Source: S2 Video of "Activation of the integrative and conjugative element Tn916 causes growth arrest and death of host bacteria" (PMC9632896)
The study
The authors ask whether Tn916, a mobile DNA element that normally sits in the bacterial chromosome and can excise and transfer to other cells, affects the bacteria that carry it. It becomes active in only a small fraction of cells, so they built a fluorescent reporter to follow single cells.

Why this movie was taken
It is one of two example movies of Bacillus subtilis strain ELC1458, with Tn916-gfp inserted between yufK and yufL. Cells were grown in minimal glucose medium with 2.5 μg/ml tetracycline to stimulate excision, then placed at time 0 on an agarose pad with tetracycline, propidium iodide and DAPI. Grey is phase contrast. Green is GFP, made only in cells where Tn916 has been activated and excised. Red is propidium iodide, which enters cells with damaged membranes and is used to mark dead cells. DAPI was in the pad, but no separate DAPI colour is evident in the frames seen. Single panel; 9 frames, printed clock 0 to 160 min (about 20 min apart if evenly spaced). Scale bar 5 μm.

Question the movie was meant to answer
How do cells with an active Tn916 behave over time, compared with neighbouring cells without GFP?

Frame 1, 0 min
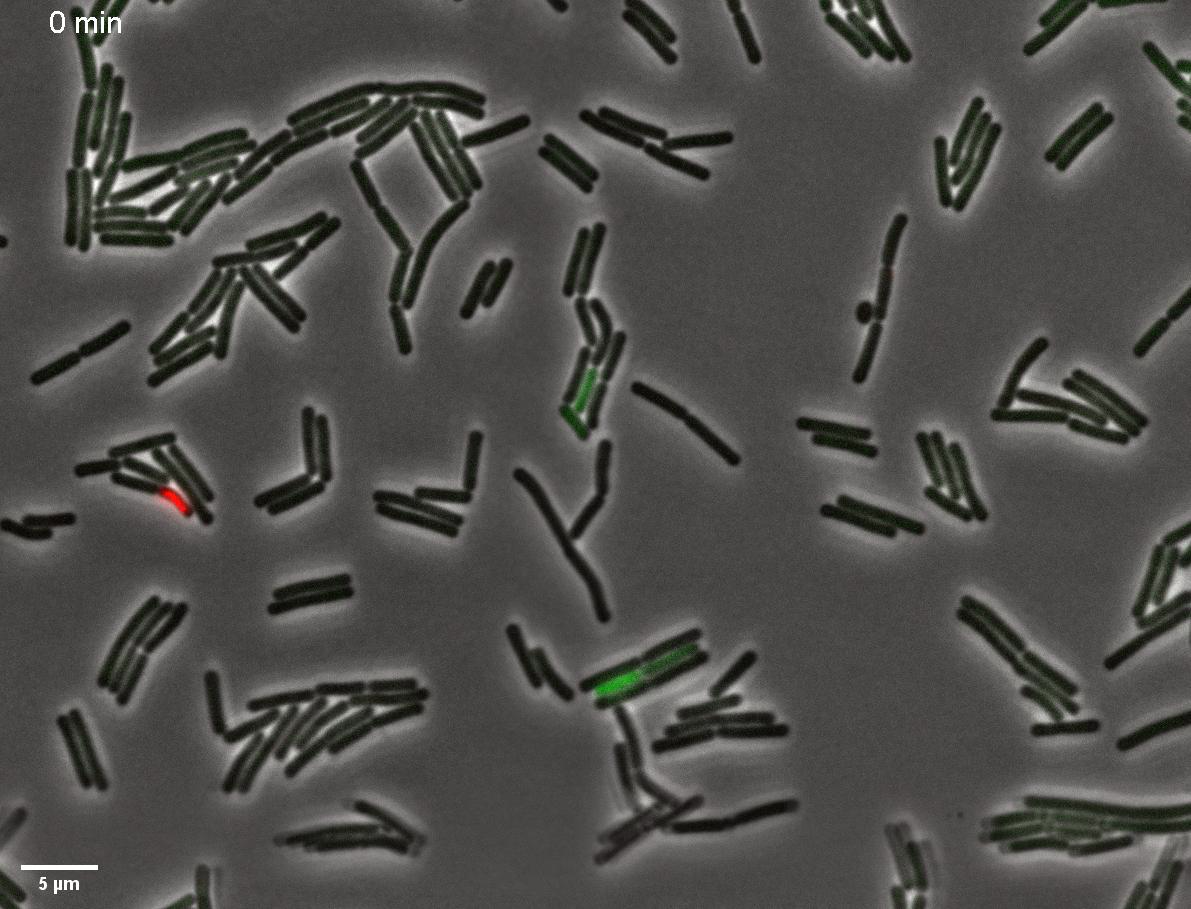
These are *Bacillus subtilis* cells, each carrying Tn916 in its chromosome as a largely silent passenger. From other work, the element encodes TetM, which protects ribosomes and lets the host grow in tetracycline. The drug also increases transcription running from *tetM* toward the excision genes. Once recombinase cuts the element out, it closes into a circle, and that transcription can continue across the joined ends into the conjugation genes. GFP therefore reports cells that have passed this switch, while propidium iodide reports lost membrane integrity. The experiment asks whether a cell that activates Tn916 keeps growing and dividing like its genetically identical neighbours.

The population begins as mostly intact, phase-dark rods, in pairs, short chains and small clusters that suggest recent division. Activation is rare: clear GFP appears in only two clusters, in a few cells of differing brightness beside dark neighbours. The brighter and dimmer cells may have switched at different times, or relatives may have inherited GFP from one activated ancestor. The weak signal in most other rods is probably background. One cell, without obvious GFP, already takes up propidium iodide, so some death occurs without visible activation. The GFP-bright cells exclude the dye and look intact; one frame cannot show whether they are growing.

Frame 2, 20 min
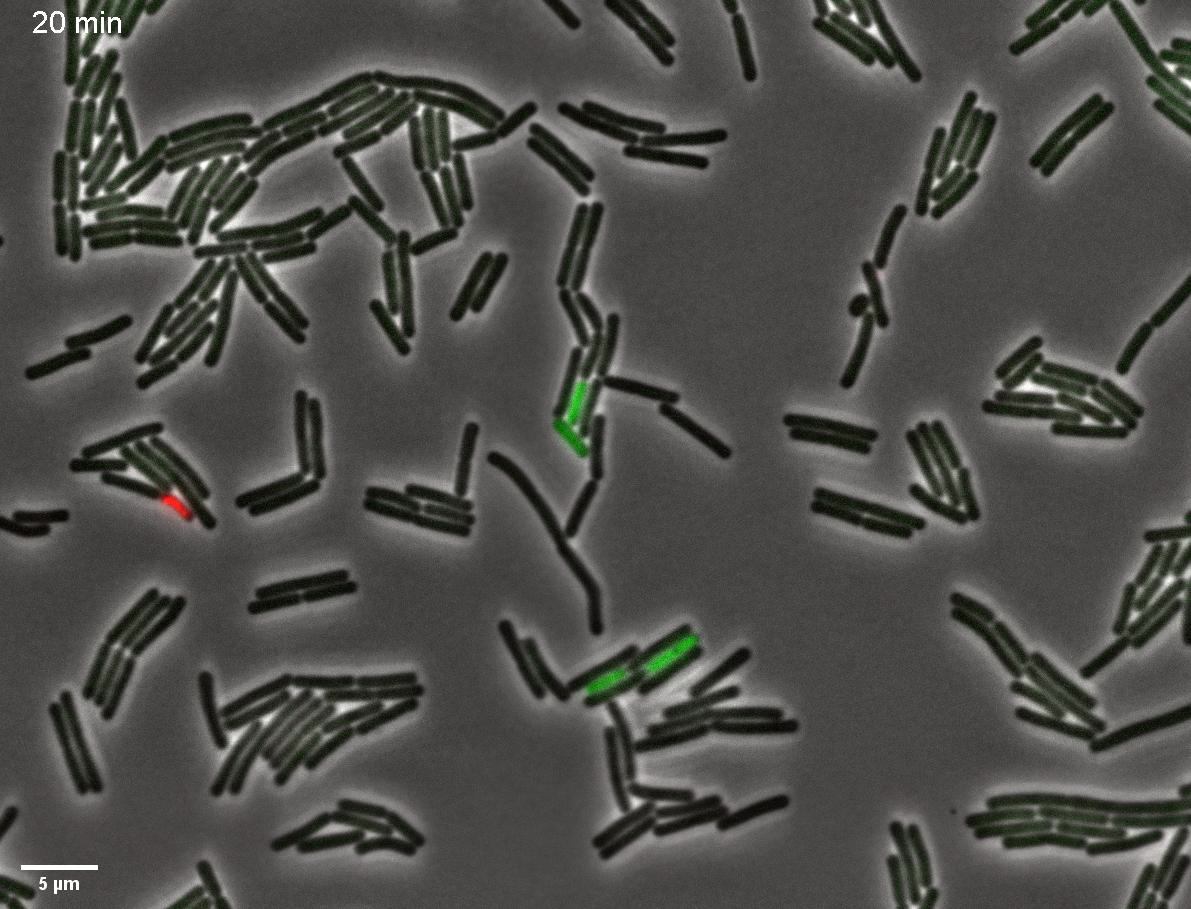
The activated cells are now deep into expression of the excised element: the initially dim cells in both clusters brighten strongly within 20 min, while neighbours stay dark, so the rise is real reporter accumulation. The cell that was already brightest changes little. This supports the earlier idea that the cells switched at different times, with the dimmer ones catching up. GFP is probably accumulating from continued transcription across the joined ends of the circle, plus maturation of protein already made. No clear new activated cell appears, so switching remains rare.

The silent majority is growing in tetracycline, as many rods septate and slide or snap apart at their junctions; an isolated silent pair adds about a quarter to its length. Activated cells are not equally affected. The upright cell of the upper cluster and both GFP-positive cells of the lower cluster add no clear length, hinting at arrest, which would also reduce dilution of GFP. The slanted upper cell still grows, from about 2.7 to 3.0 μm, probably because it is earlier in the programme. One interval is too short to be sure. All four still exclude propidium iodide, so any slowing precedes membrane failure. The dead cell stays stained and does not grow.

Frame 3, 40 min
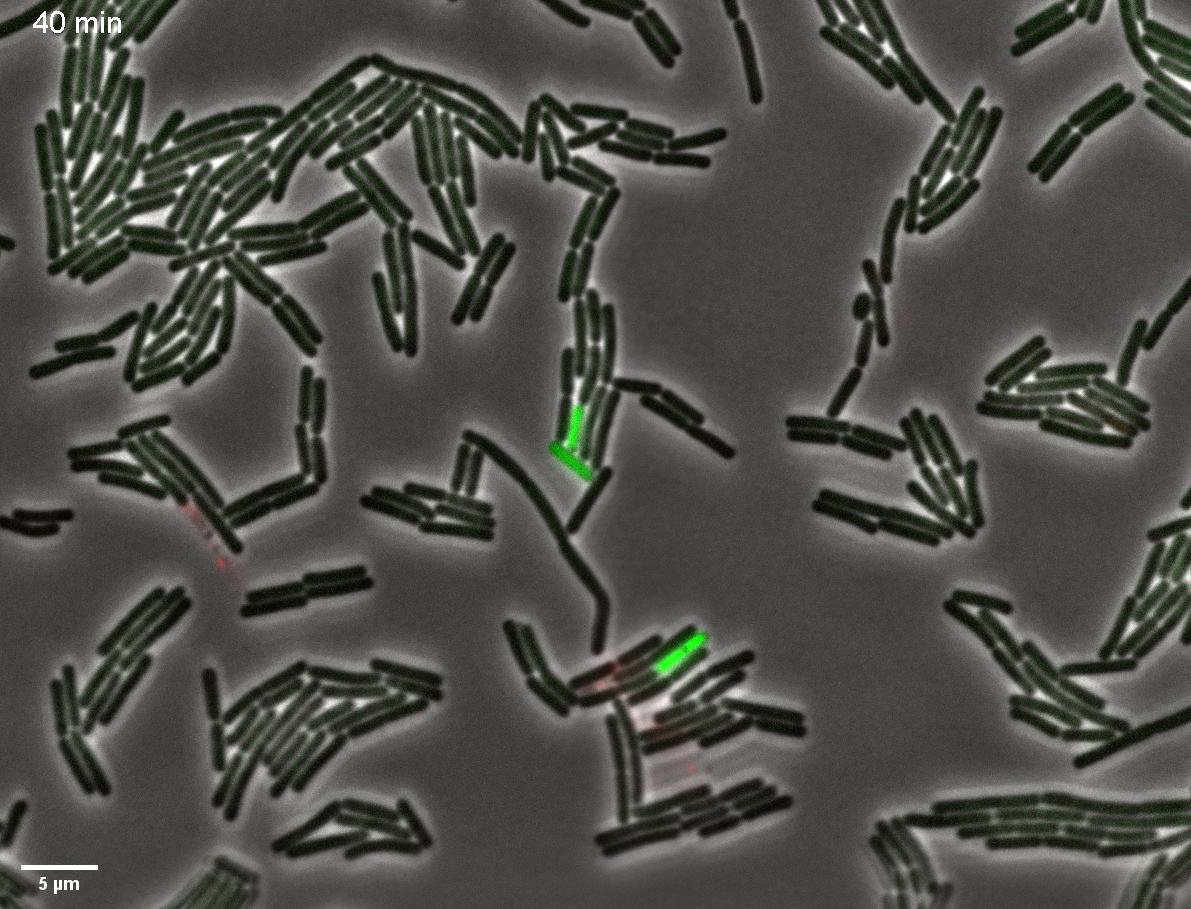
One of the activated cells has now died, apparently by lysis. The left GFP-bright cell of the lower cluster loses its signal within 20 min, leaving only faint, diffuse propidium iodide among surviving rods. Bleaching would not do this selectively: the other three activated cells keep their GFP or brighten further. Its envelope probably ruptured, spilling GFP and cytoplasm, while the dye stains leftover DNA. Faintly stained material also lies nearby, perhaps spread from this lysis. The break falls between frames, so an intermediate intact, dye-filled stage could have been missed.

The surviving activated cells exclude the dye but differ in growth. The lower-cluster cell and the upright upper cell add no clear length, as silent neighbours elongate, divide and extend their clusters. The slanted cell, whose GFP is still climbing, lengthens again, from about 3.0 to 3.4 μm, more slowly than an isolated silent group, which adds about a quarter. Growth therefore seems to slow progressively after activation rather than stop at once; expression of the element's own genes may be responsible, though one death cannot prove it. The originally stained cell, without obvious GFP, has also disintegrated into a faint smear, so lysis is not exclusive to activated cells.

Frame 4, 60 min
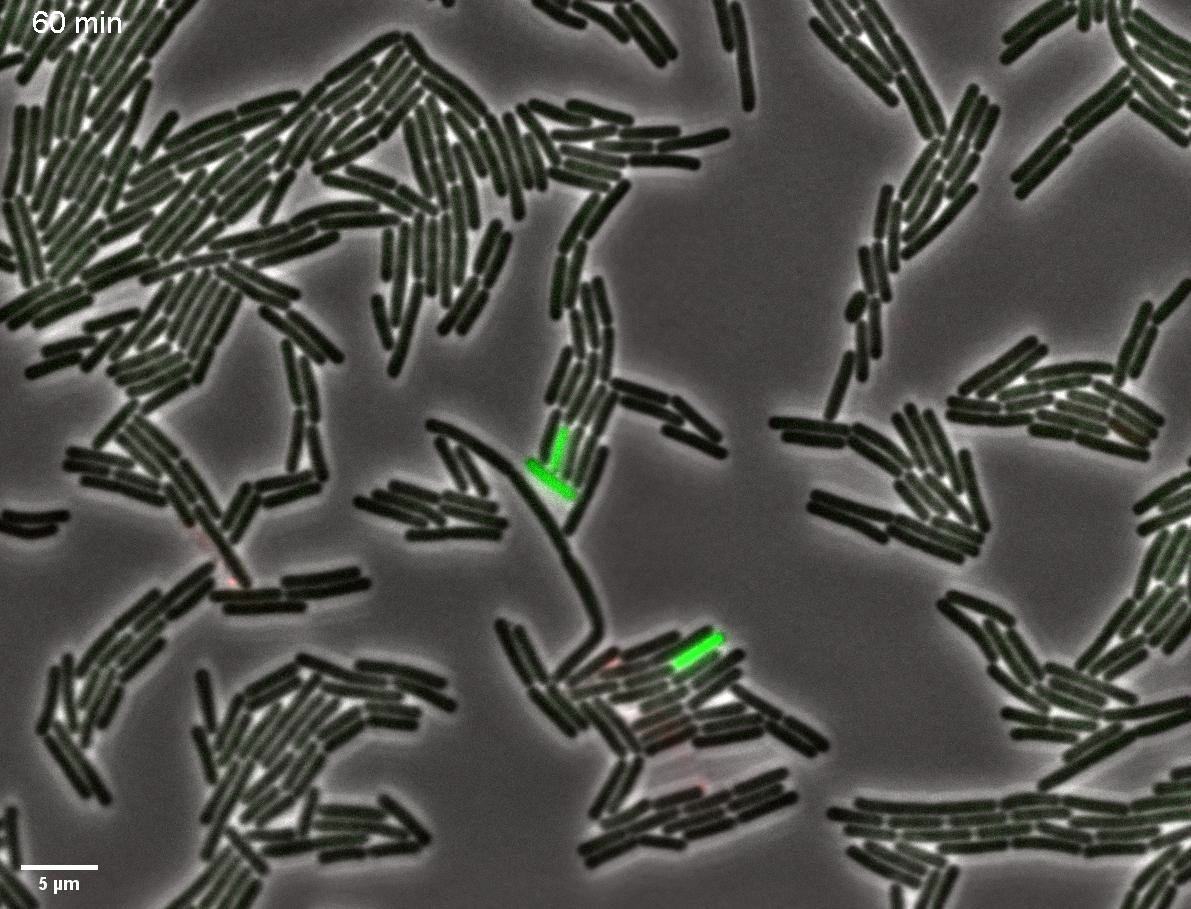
The three remaining activated cells are alive, but only one is still growing. The slanted cell of the upper cluster lengthens from about 3.4 to 3.8 μm and its GFP keeps rising, so its transcription and translation, or at least GFP maturation, continue. It has added about 40% since the start, while an isolated group of silent rods has nearly doubled its length, so it grows at a reduced rate. The upright cell beside it and the lower-cluster cell have not measurably grown, and their GFP has reached a plateau, although the brightest signal is close to the display limit. None has visibly divided. This points to a growth block that tightens as the reporter accumulates, with division already prevented, and probably linked to the element's own gene products. All three exclude propidium iodide, so one activated cell's lysis by 40 min has not been followed by others; time to death evidently varies.

Silent cells keep elongating and dividing, and their expansion carries the activated cells along and pushes into the faint debris of lysed ones. One long, unlabelled filament also lengthens, so poor cell separation occurs without visible activation. No clear new GFP-positive cell appears.

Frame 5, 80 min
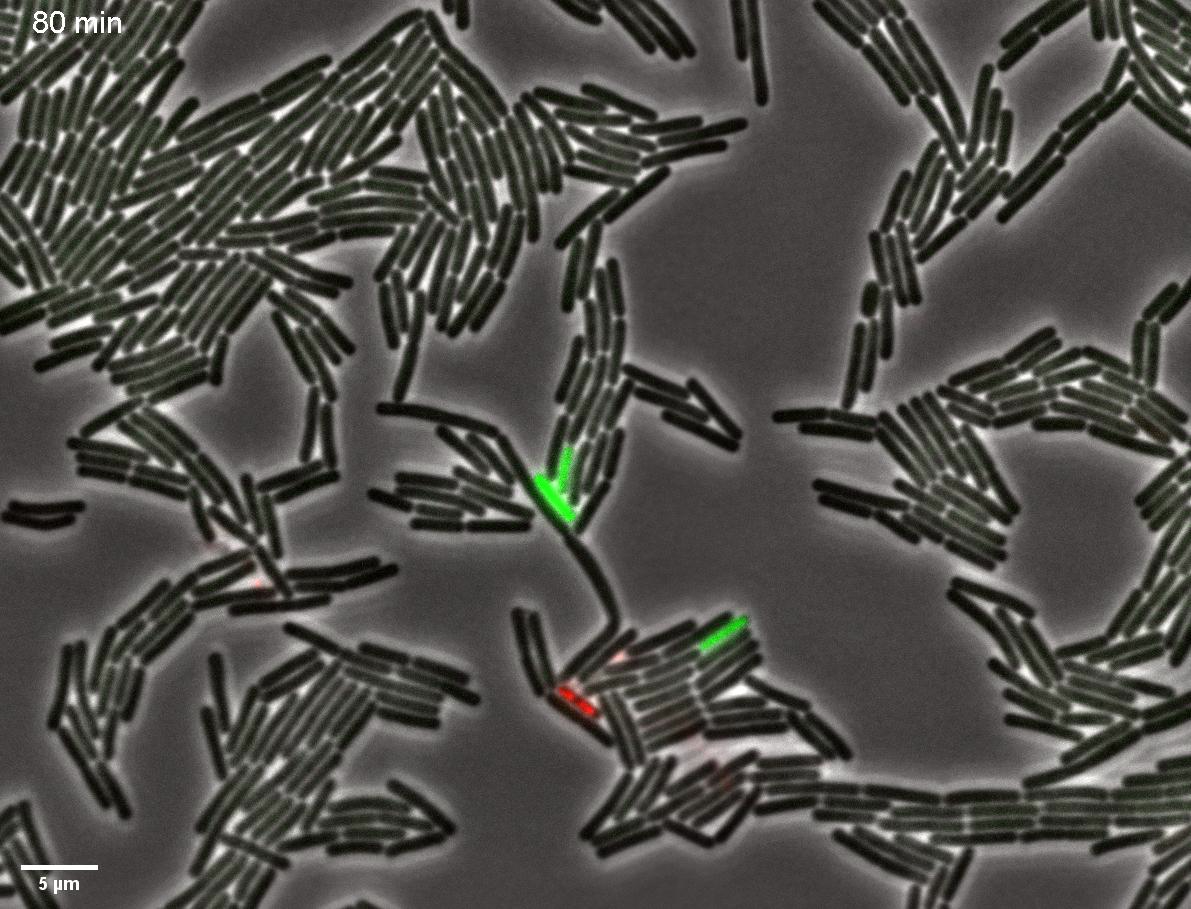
The last growing activated cell has now stalled: the slanted cell stops lengthening at about 3.7 to 3.8 μm, although its GFP is still rising slightly, so protein accumulates after extension ends. An isolated group of silent rods adds roughly another quarter to its length in the same interval. The lower-cluster cell loses part of its GFP, while the upright upper cell stays about as bright as before. Since the lower cell has not lengthened or divided, dilution by growth explains little of its loss. Reporter synthesis may be failing while GFP bleaches or degrades, or GFP may be leaking through a weakening envelope. Bleaching shared by all cells is a poor explanation, because its effect is not seen in the other two. All three still exclude propidium iodide and keep their rod shape, so membrane failure is not yet shown.

A different cell, at the edge of the lower cluster, has died. It had no obvious GFP at 60 min, and propidium iodide now fills it in patches, probably the nucleoids, inside a still-intact rod. Death therefore also strikes visibly silent cells, but it is rare among the many that keep elongating, dividing and merging their clusters.

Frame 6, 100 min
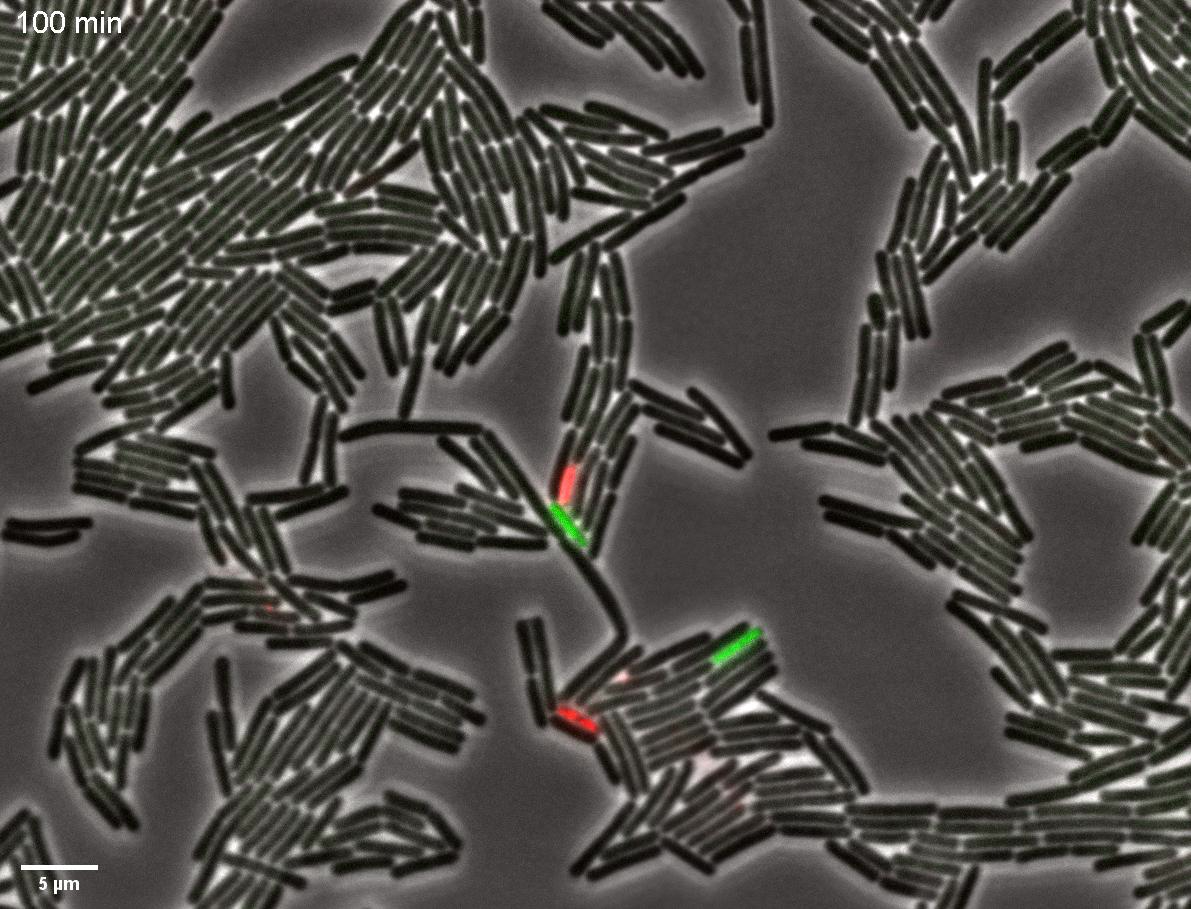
A second activated cell has now died: the upright cell of the upper cluster has lost its GFP and filled with propidium iodide. It was still bright at 80 min but had added no clear length and had not divided, so in this cell growth arrest came before membrane failure, and GFP loss and dye entry fell within the same 20 min. The envelope probably gave way, letting GFP out and dye in to bind nucleic acid. The body has also lost much of its phase-dark density, which suggests cytoplasm escaped too. The stain keeps a rod shape, unlike the first activated cell, already reduced to debris when next seen, so some wall probably outlasts the membrane barrier.

The slanted neighbour stays intact but is dimmer and slightly shorter, perhaps from lost turgor or a change in tilt. The lower-cluster cell holds the reduced GFP level it reached at 80 min, without fading further, so a partial loss need not mean imminent lysis. Neither has divided.

The unactivated cell that died at 80 min remains a stained rod, and one rod in the large upper colony shows faint dye, possibly early damage. Most silent cells keep elongating and dividing, making death far commoner among the few activated cells.

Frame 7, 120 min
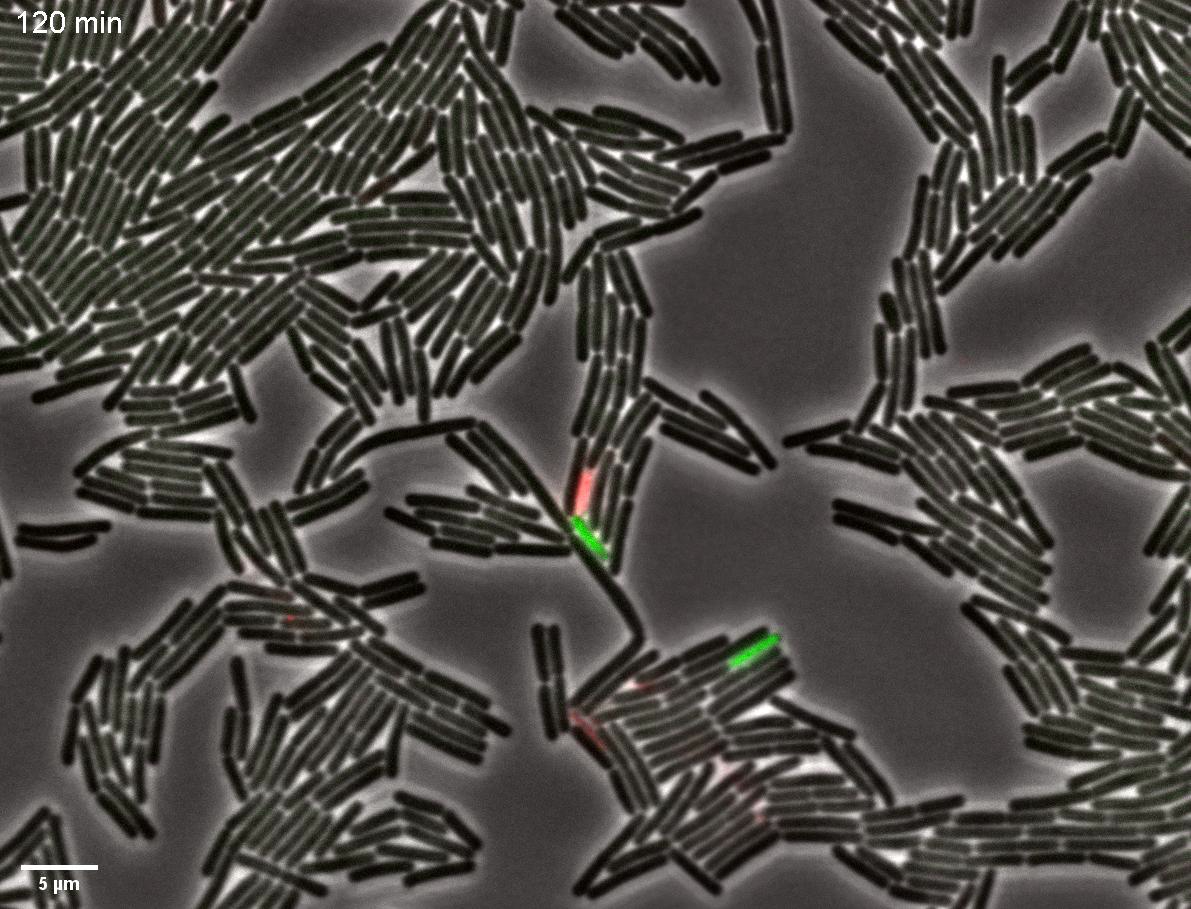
The two surviving activated cells remain alive but arrested: both keep bright GFP, exclude propidium iodide, and have neither divided nor measurably lengthened, although silent neighbours are still elongating, dividing and closing the gaps between clusters. Their membranes still hold in GFP, so the arrest can last well over an hour without lysis. The effect is probably due to products of the excised element acting on growth or the envelope. Tetracycline alone is a poor explanation, since silent siblings grow in the same drug.

The dead cells are at different stages of breakdown. The silent cell that died by 80 min has lost its compact, strongly stained rod and left a faint smear, probably as its wall gave way and its DNA dispersed or was degraded. The dead activated cell of the upper cluster still holds its stain within a rod outline, so its wall persists after membrane failure.

The faintly stained rod in the large colony has not progressed, which weakens the suggestion of early damage. No clear new activated cell appears.

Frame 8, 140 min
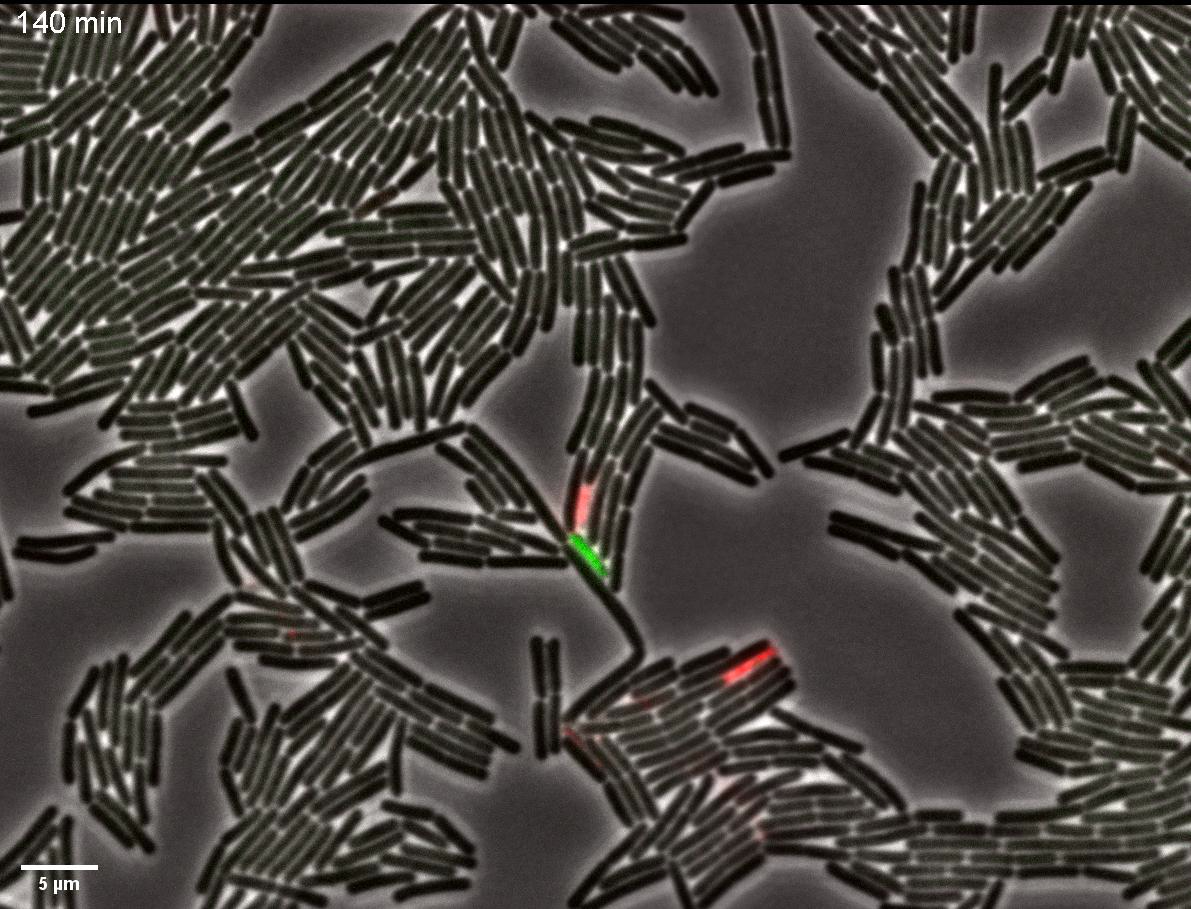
A third of the four activated cells has now died: the membrane barrier of the lower-cluster cell has failed within 20 min. It was still bright with GFP at 120 min, but has now lost that signal and filled with propidium iodide in the shape of a rod. GFP probably escaped as dye entered and bound nucleic acids. Part of the body has turned phase-bright, so cytoplasm has probably been lost as well while some wall still confines the stain. This cell had lost part of its GFP by 80 min, then held nearly steady through 120 min, so the final failure was not the end of a continuous fade. The upright upper-cluster cell also went from bright to stained between two frames, so abrupt failure is common to both. Long growth arrest is their shared precursor, probably reflecting damage or a block caused by the element's products.

The slanted cell alone remains GFP-bright and dye-excluding, still undivided and no longer. The upright cell beside it keeps its rod-shaped stain.

Silent cells remain overwhelmingly intact in the same drug, with no clear new deaths. They lengthen only modestly here, perhaps as crowding or nutrients begin to limit them, so survival now separates the groups more clearly than growth.

